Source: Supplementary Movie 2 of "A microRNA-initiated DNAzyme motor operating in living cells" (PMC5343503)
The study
The authors build a synthetic DNA device on 20 nm gold nanoparticles. Each particle carries many substrate strands tagged with the green dye FAM, and some DNAzymes (DNA that cuts the substrate), each blocked by a locking strand. The lock is designed to be removed by the microRNA miR-10b; the DNAzyme also needs manganese (Mn2+) to cut. They test the device in buffer and in cultured cells.

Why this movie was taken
It is the time-lapse of the complete device in live MDA-MB-231 human breast cancer cells. Cells were incubated with the particles for 2 h and washed, then Mn2+ and operating buffer were added. Imaging began immediately, on a spinning disk confocal, at 2 frames per min for 60 min. Single panel: green is FAM, which is quenched while held on the gold and can fluoresce once released; the grey image appears to be transmitted light (not stated). No clock or scale bar is visible.

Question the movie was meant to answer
After Mn2+ is added, does FAM fluorescence in the cells change over time, where, and does it differ between cells?

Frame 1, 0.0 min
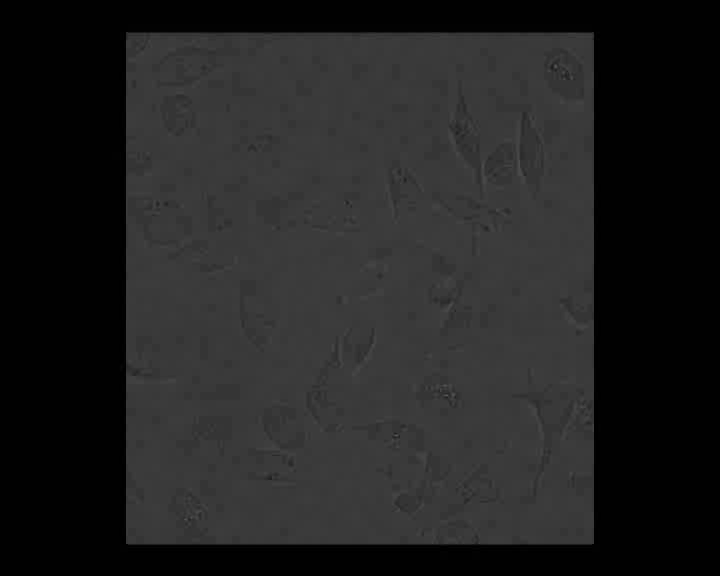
These MDA-MB-231 cells have been given a DNA machine that should stay silent until two keys meet inside them. On each gold particle, the metal quenches the FAM on its substrate strands while a locking strand holds every DNAzyme inactive. By design, miR-10b pairs with the lock and strips it off. With Mn2+ as cofactor, the freed arm then cuts one neighbouring substrate after another, so one microRNA should release many FAM fragments. In other work this invasive breast line is rich in miR-10b, and DNA-coated gold usually enters cells by endocytosis. Particles probably sit in endosomes, and some must reach the cytosol to meet the microRNA.

At the start the machine appears off: no cell shows FAM above background, so loading and washing have left little detectable free dye. That fits intact, quenched substrate, although FAM also dims in acidic endosomes. The cells are attached and spread, many of them spindle-shaped with tapering processes, as expected for this mesenchymal-like line. Several contain clustered granules, perhaps endosomes or lysosomes, but transmitted light cannot show whether they hold gold.

Mn2+ has just been added, so the test is whether FAM now rises, and in which cells. A rise alone would not prove DNAzyme cutting, since nucleases or thiols could also free the dye.

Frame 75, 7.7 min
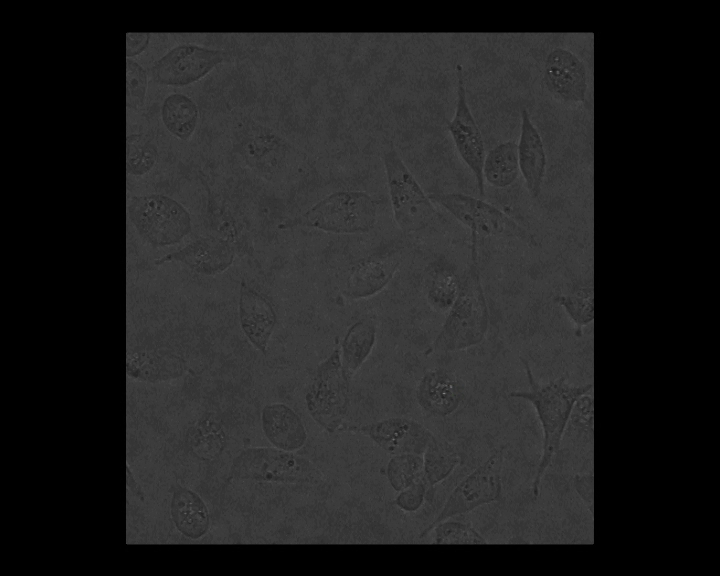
The machine still gives no detectable output: nearly eight minutes after Mn2+ was added, no cell shows FAM above background. So there has been no rapid, cell-wide release of dye, although cutting too sparse to detect could already be under way. Several steps could cause the lag. Mn2+ has to cross the membrane through metal transporters or enter with endocytosed fluid, and it must reach the same compartment as the particles. miR-10b, normally held in Argonaute proteins, must find and displace the locks. Enough FAM must then collect to be seen. The movie cannot tell which step is limiting.

The cells tolerate the added Mn2+ and buffer so far: they keep their positions, outlines and long processes, with no blebbing or obvious retraction. Cell edges and vesicles look clearer mainly because the video compression settles, so this is not spreading or new uptake. The clearer view shows granules in most cells, more widely than I first noted, and rounder cells among the spindle-shaped ones.

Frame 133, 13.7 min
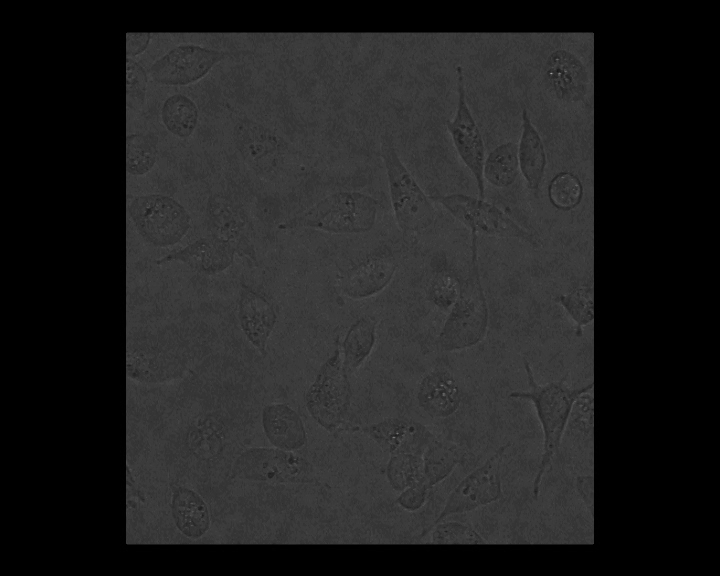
The machine's output is still undetectable almost 14 minutes after Mn2+ was added: no cell shows FAM above background, not even in its granule-rich regions. If cutting has begun, the freed dye is too sparse to see, is dimmed in acidic endosomes, or is so faint that the compressed video discards it. The silence also argues against massive early leakage of FAM by nucleases or thiols, but it cannot tell a locked DNAzyme from one still lacking Mn2+.

The cells, meanwhile, remain active. Granules change position within several cells while the cell bodies stay put, which fits vesicle traffic along the cytoskeleton, the same traffic that would probably carry endocytosed particles. Most cells keep their spread shapes.

A round, sharply outlined cell appears beside a spindle-shaped neighbour between 9.8 and 10.8 minutes, then stays there, without detectable FAM. No adjacent cell rounds up or divides to produce it, so it is probably a loose cell that drifted in and settled; whether it is mitotic, dying or simply detached is unclear.

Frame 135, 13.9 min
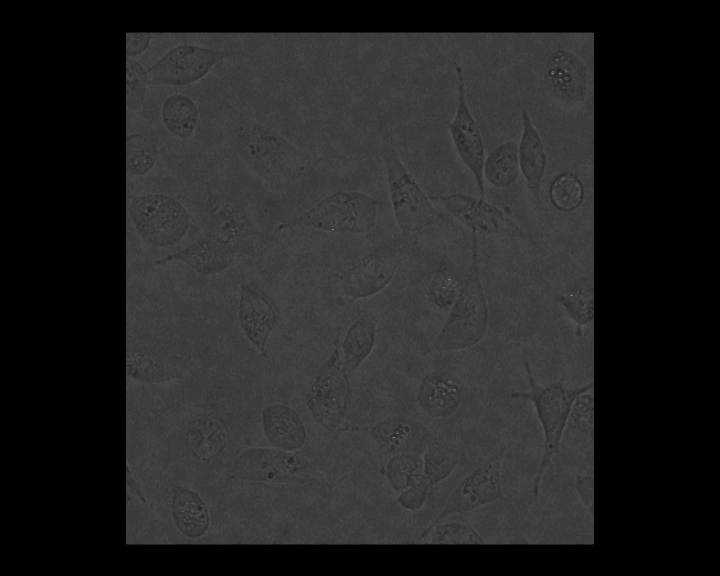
The machine may be giving its first detectable output: two tiny FAM points appear, one at the lower margin of a tapered cell and one at the upper margin of a cell at the field's edge. Every other cell remains dark.

If they are real, many dye strands have probably escaped quenching together within a confined space, such as a vesicle or a cluster of particles. A short fragment loose in the cytosol would be expected to diffuse and give a faint haze instead. Their place at the cell edge also fits particles in peripheral endosomes or still stuck to the membrane, where miR-10b would not readily reach them, so non-specific release is possible.

Two points in one frame could still be detector noise; persistence or growth would argue for release. The compressed video also refreshes here, so faint points could have been hidden earlier, and the sharper granules are not evidence of new vesicle traffic. The cells keep their shapes and attachments.

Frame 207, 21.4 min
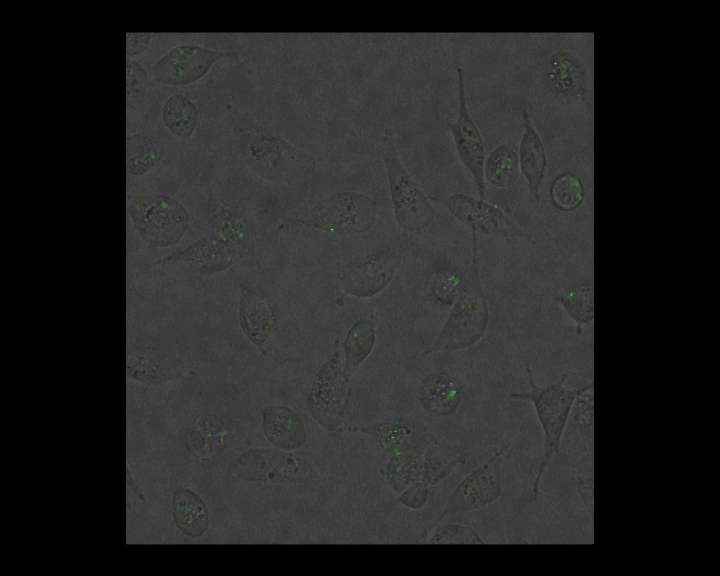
The machines are now giving visible output in many cells, though unevenly. The two early FAM points persist, so they were not detector noise. From about 15 to 16 minutes, FAM builds up beside the granules of one rounded cell and keeps brightening. By 19 minutes puncta have appeared in many other cells, and they continue to strengthen. Such gradual growth fits DNAzymes cutting strand after strand, but steady non-specific release would look similar.

Most FAM lies in puncta and clusters, often in granule-rich cytoplasm, with no even haze through the cells. The freed dye, or the particles themselves, therefore probably remain concentrated in or near endosomes. How miR-10b would reach machines enclosed there is unclear; leaky endosomes are one possibility.

Onset within a few minutes across separate cells suggests a shared cause, probably Mn2+ entry or signal crossing the detection limit. The star-shaped cell stays dark despite its healthy spread form, perhaps because it holds fewer particles, less Mn2+ or less accessible miR-10b.

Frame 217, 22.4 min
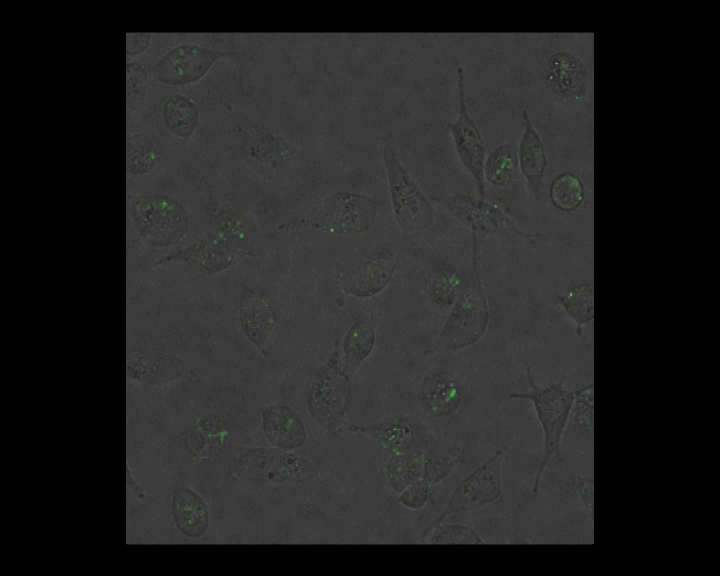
The machines' visible output about doubles in this one minute, and it does so in nearly every cell that had already lit up. FAM gains in existing puncta, including the early point at the edge of the right-hand border cell, and separate spots across the field rise from about 35 to 46. In the flat cell crossed by a neighbour's long process, several fainter puncta join the single one seen before. Faster release is possible, but such an even jump in unconnected cells would need a shared trigger, and the compressed video recoding faint dye could produce part of it. The size of the step is therefore a poor measure of cutting rate.

In a second granular, rounded cell and the flat cell touching it, diffuse FAM patches now look more compact, as if dye or particles were held in vesicles clustered around the granules. Vesicles moving together, or shifting through the thin optical section, could produce this without any new cutting.

The cytoplasm still shows no even haze, so released strands probably remain trapped or bound. The star-shaped cell remains essentially dark, so the difference between cells persists. Whether miR-10b drives the rise is still untested here.

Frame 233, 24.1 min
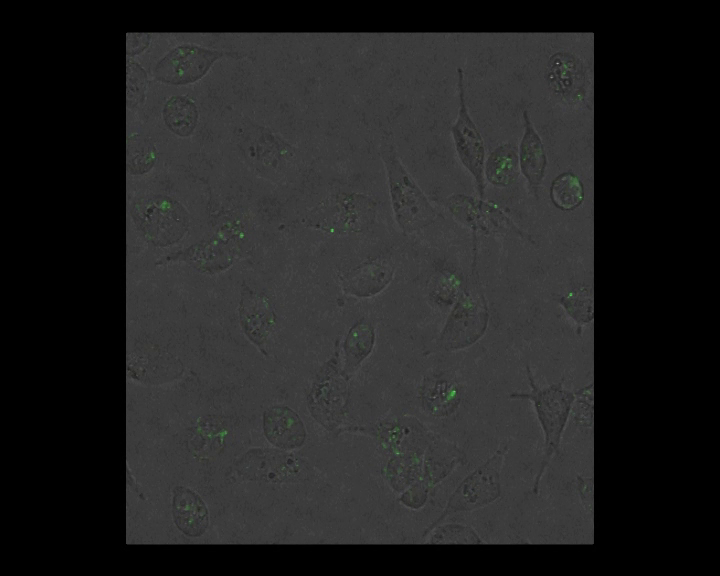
The machines' output keeps rising across the field: visible FAM grows by about 40% in under two minutes, and separate spots go from about 46 to 74. Cells that were already bright gain, as do faint ones. The slowest is the granular rounded cell, which holds the brightest cluster and gains only about an eighth. In the thin, spread cell toward the upper left, a barely visible punctum strengthens across successive frames, and the lens-shaped cell left of centre gains several spots. So some compartments pass the detection limit later than others, perhaps because they hold fewer particles or less Mn2+. A vesicle moving into the optical section could look the same, and in this compressed video part of the gain may be faint dye becoming encodable. The bright cluster's slowness could mean that much of its substrate is spent, or that bleaching or acidic dimming offsets release.

The main clusters also hold their places within the cells. Actively transported endosomes can cross micrometres in seconds, so these FAM-bearing compartments are probably mostly docked or crowded together, as late endosomes and lysosomes often are in other cells, although short excursions between images would be missed. The cells stay attached and keep their shapes, and the star-shaped cell remains almost dark.

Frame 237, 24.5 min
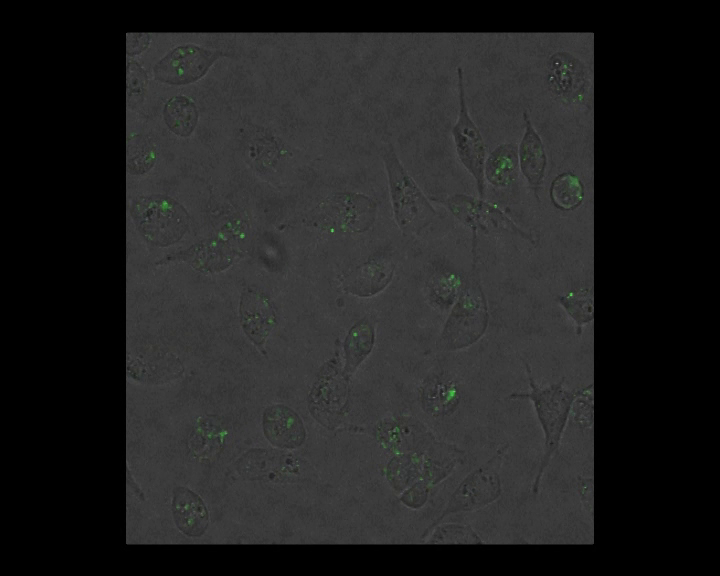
The machines' visible output steps up by about 40% within this half minute, in bright and faint cells alike. FAM gains in the large oval cell at left, the elongated cell beside it and the lens-shaped cell below. Most of the gain lies in spots that were already there becoming larger and brighter; the number of spots rises only slightly. Cell outlines and granules sharpen at the same moment, so a video refresh or a small focal shift probably contributes. A synchronized burst of cutting is not needed to explain it, but real release continuing from the previous minutes cannot be separated from the refresh. The punctum in the thin, spread cell gains only a little.

In the elongated cell at left, the chain of FAM puncta keeps its spacing as separate spots. The dye-bearing compartments therefore neither merge nor visibly leak here, in line with dye or particles confined in docked vesicles.

A blurred, FAM-negative body now lies beside that cell. It is probably a loose cell or debris floating above the attached layer, since no neighbour rounds up or detaches. The star-shaped cell remains nearly dark.

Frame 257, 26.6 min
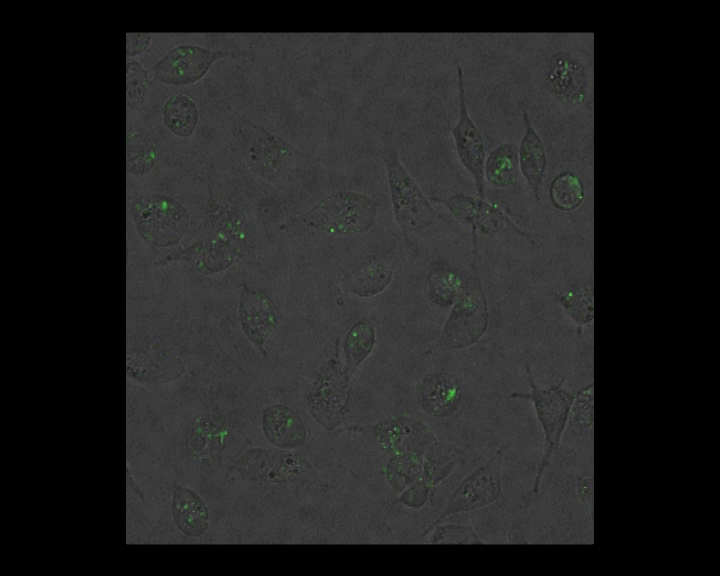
The machines' output pauses: after a small gain by about 25 minutes, visible FAM shows no net rise, while the compartments holding it rearrange a little. In the elongated cell at left, the upper puncta become smaller and dimmer and take slightly different positions between 25.2 and 25.5 minutes, while a small cluster near its lower margin stands out more. Vesicles moving in and out of the thin optical section could explain this without new cutting or dye loss. Many cell outlines change in the same step, so a small focal shift or video refresh probably contributes.

The strongest clusters, including those in the granular rounded cell and at the elongated cell's neighbour's lower edge, stay put, and no cytoplasmic haze replaces the weaker spots. That argues against widespread endosome rupture.

The blurred body vanishes by 25.5 minutes without disturbing its neighbour, supporting a floating cell or debris. The star-shaped cell remains nearly dark.

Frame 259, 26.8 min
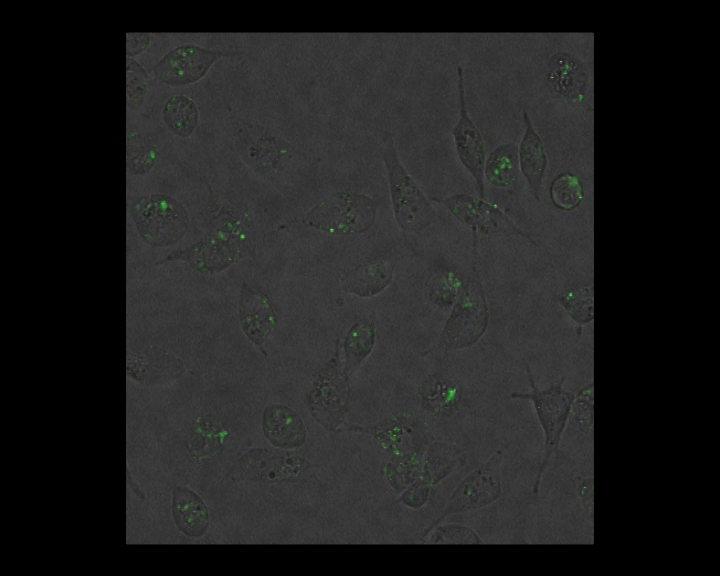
The machines show no real gain over these few seconds, less than the stated 30-second imaging interval. FAM spots and cell outlines sharpen together across the field, so the video has probably refreshed. In the oval cell wedged between two spindle-shaped neighbours, smeared FAM resolves into separate puncta in the same region. The flat cell crossed by a long process likewise shows crisper spots, without clear new release. This supports dye or particles held in many small compartments rather than spread through the cytosol.

The round, sharply outlined cell beside the right-hand spindle cell, probably the late arrival, differs: in both frames it carries a broad FAM patch against one side, a bright point at its edge and a faint rim. Particles at the membrane, crowded vesicles or out-of-focus light from a thick, rounded cell could explain this, so its signal is weaker evidence for miR-10b-driven cutting. The star-shaped cell stays nearly dark.

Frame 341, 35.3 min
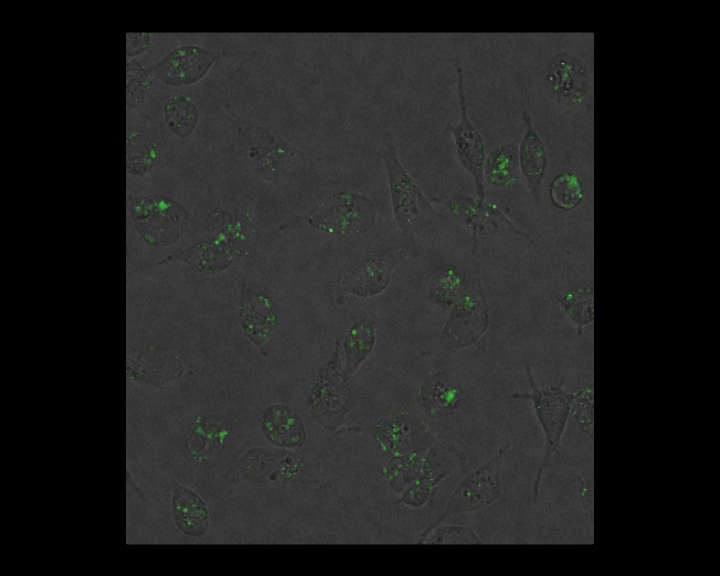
The machines resume producing output and then stall. Visible FAM climbs by about two thirds up to 32 minutes, in nearly all cells, with separate spots rising from about 120 to 170; over the next three minutes it stays flat or slips slightly. In the oval cell between two spindle-shaped neighbours, separate spots grow into a denser central group. The tapered cell nearby, the flat cell with large dark vacuoles and the lower cell of the crowded group also gain puncta that persist. The slow, staggered rise fits repeated cutting in compartments that reach detectability at different times, though nonspecific release or particles still moving inward could contribute. The stall could reflect slower cutting, bleaching that balances release, or a small loss of focus.

In the granular rounded cell, the streak of FAM shortens into a compact spot beside the granules after about 31 minutes, probably through vesicles clustering or turning within the optical section. The late-arriving round cell brightens at its patch and rim, so its signal may still be partly at the surface.

No even cytoplasmic haze develops. The star-shaped cell stays nearly dark while its border neighbour gains puncta, so local Mn2+ supply alone is an unlikely explanation; particle uptake or accessible miR-10b may differ. The flat, vacuolated cell rounds one of its thin ends, a local retraction without blebbing.

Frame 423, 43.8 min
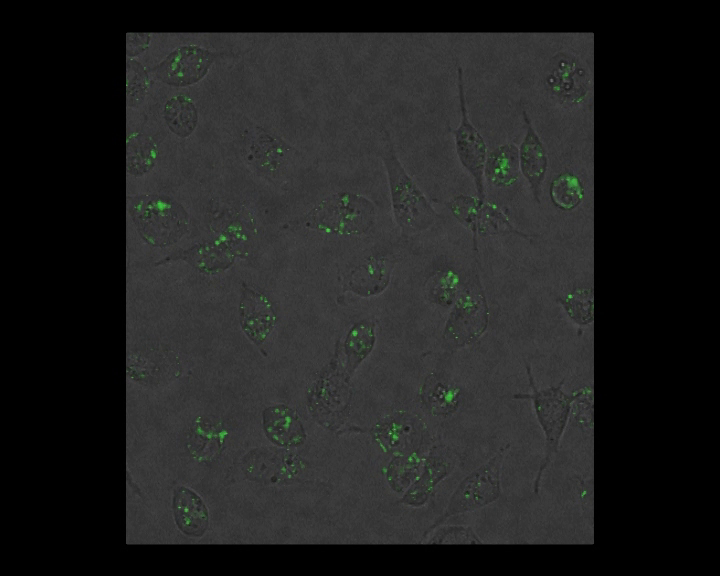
The machines' output leaves its standstill abruptly. FAM slips a little further until about 37 minutes, then climbs by about 80% between 37.4 and 41.5 minutes, and settles back about 10% lower by the end. The gain is shared: the large oval cell at left, the oval cell between two spindle neighbours and the late-arriving round cell, all bright already, rise along with fainter cells. In the oval cell above the flat, vacuolated cell, and in the small tapered cell near the centre, existing puncta strengthen and remain brighter. A common rise like this could be renewed release, but better focus or video recoding could also lift all cells together. The compact spot in the granular rounded cell is the exception: it rises with the rest and then falls back to where it started, perhaps because its substrate is running low or bleaching offsets release.

At 42.6 minutes a bright, FAM-negative body lies over the oval cell above the vacuolated one and is gone a minute later, leaving that cell and its puncta in place, so it was probably floating past. FAM dims across the field in the same image, distant cells included, so this is not dye loss from one cell.

The upper cell of the crowded group carries a more complete row of puncta along its margin, with others deeper inside. Peripheral endosomes fit this, but so do membrane-bound particles, where miR-10b would be less accessible. The cells stay attached, without a cytosolic haze. The star-shaped cell shows only a few faint specks.

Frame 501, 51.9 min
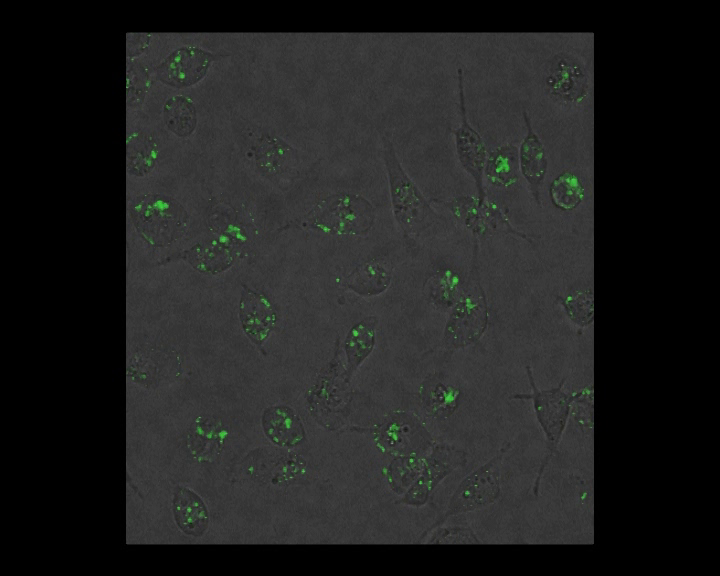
The machines continue to add FAM: visible signal grows by about a third over these eight minutes, and more of it sits in larger spots, which are not fewer. In the oval cell above the flat, vacuolated cell, the central spots become larger and brighter by about 48 minutes and stay so. The tapered cell left of centre shows a similar gain. Continued release inside existing compartments fits this, as does endosomes clustering or fusing and pooling dye already freed; this resolution cannot separate them.

The crowded group's upper cell keeps its marginal row while its central cluster becomes denser, and the flat, vacuolated cell gains puncta. The late-arriving round cell shows more signal inside its rim, probably from inward-moving particles or a focal shift.

FAM in the granular rounded cell also resumes rising, by about a third, so its substrate was not exhausted and its pause was at least partly bleaching, focus or vesicle position; it ends only slightly above its level at 41.5 minutes, so it still lags behind most cells. The star-shaped cell remains almost dark, though its few specks brighten. Even at 52 minutes no cytosolic haze appears, and the cells stay attached without blebbing, so any toxicity is not yet visible.

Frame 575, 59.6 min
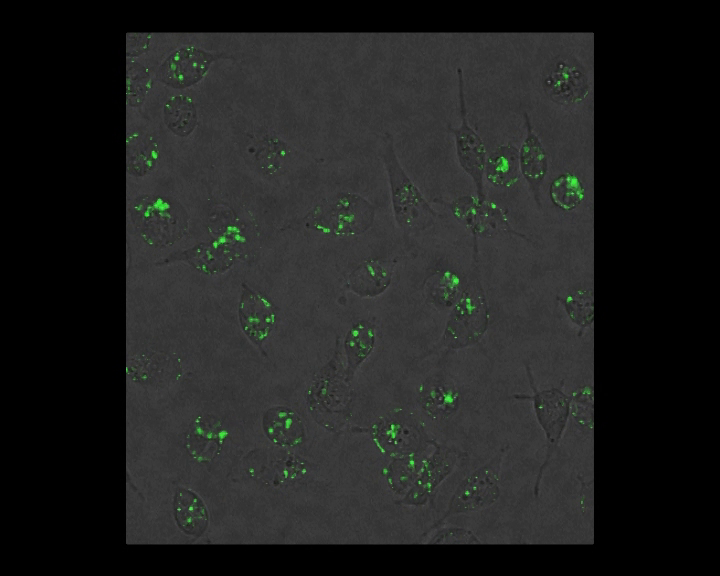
The machines' output is still rising, not levelling off. Over nearly eight minutes visible FAM grows by a further third or more, as much in proportion as in the eight minutes before. The strong spots become more numerous, by about 40%, while their size hardly changes. The rise is uneven: FAM climbs to about 54 minutes, drops by about a seventh in one image across the field, then recovers step by step and passes its earlier peak. A drop shared by so many separate cells is more likely focus or video coding than dye loss, and the last, sharper-looking step may be partly a refresh, but it continues a trend already under way.

In the lens-shaped cell left of centre, puncta regroup along one margin and in the middle, and the oval cell between two spindle neighbours gathers its central FAM into a more compact mass. Vesicle clustering fits both. In the crowded group, the spots of the upper cell's marginal row join into a nearly continuous bar, and puncta below it shift as cell borders change. The granular rounded cell gains least among the bright cells. The star-shaped cell's body narrows somewhat, a mild retraction without blebbing.

After an hour, FAM has risen from undetectable to punctate in most cells, while the star-shaped cell keeps only specks and no cytosolic haze is visible. Without a no-Mn2+ or scrambled-lock control here, the rise after Mn2+ was added fits Mn2+-dependent release but proves neither that dependence nor that miR-10b drives it.

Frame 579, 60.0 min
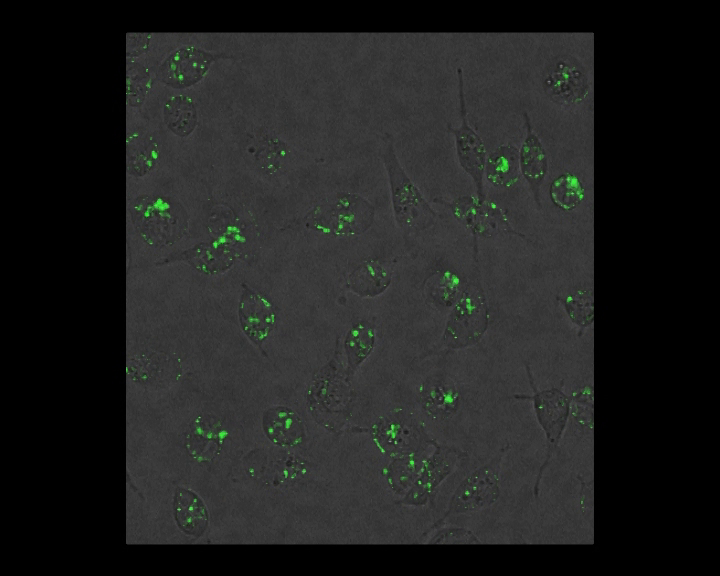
The machines add no detectable output over the last half minute. The main FAM clusters keep their places and brightness, including those in the granular rounded cell and the pair of touching cells, and total visible FAM changes by only about 1%. This is shorter than the roughly one-minute spacing at which fresh images appear in the film, so it says nothing about whether the rise of the preceding minutes has ended.

The hour ends with FAM at its highest level, held in discrete compartments without visible cytosolic haze, and in very different amounts from cell to cell: the oval cell between two spindle neighbours holds about ten times as much as the star-shaped cell's few specks. The stable clusters fit dye or particles confined in docked, probably endosomal, vesicles. In other cells most DNA-coated gold does stay in late endosomes (PMC12203632). Differences in particle uptake, Mn2+ entry or accessible miR-10b could each explain the variation between cells, and this movie alone cannot separate them.

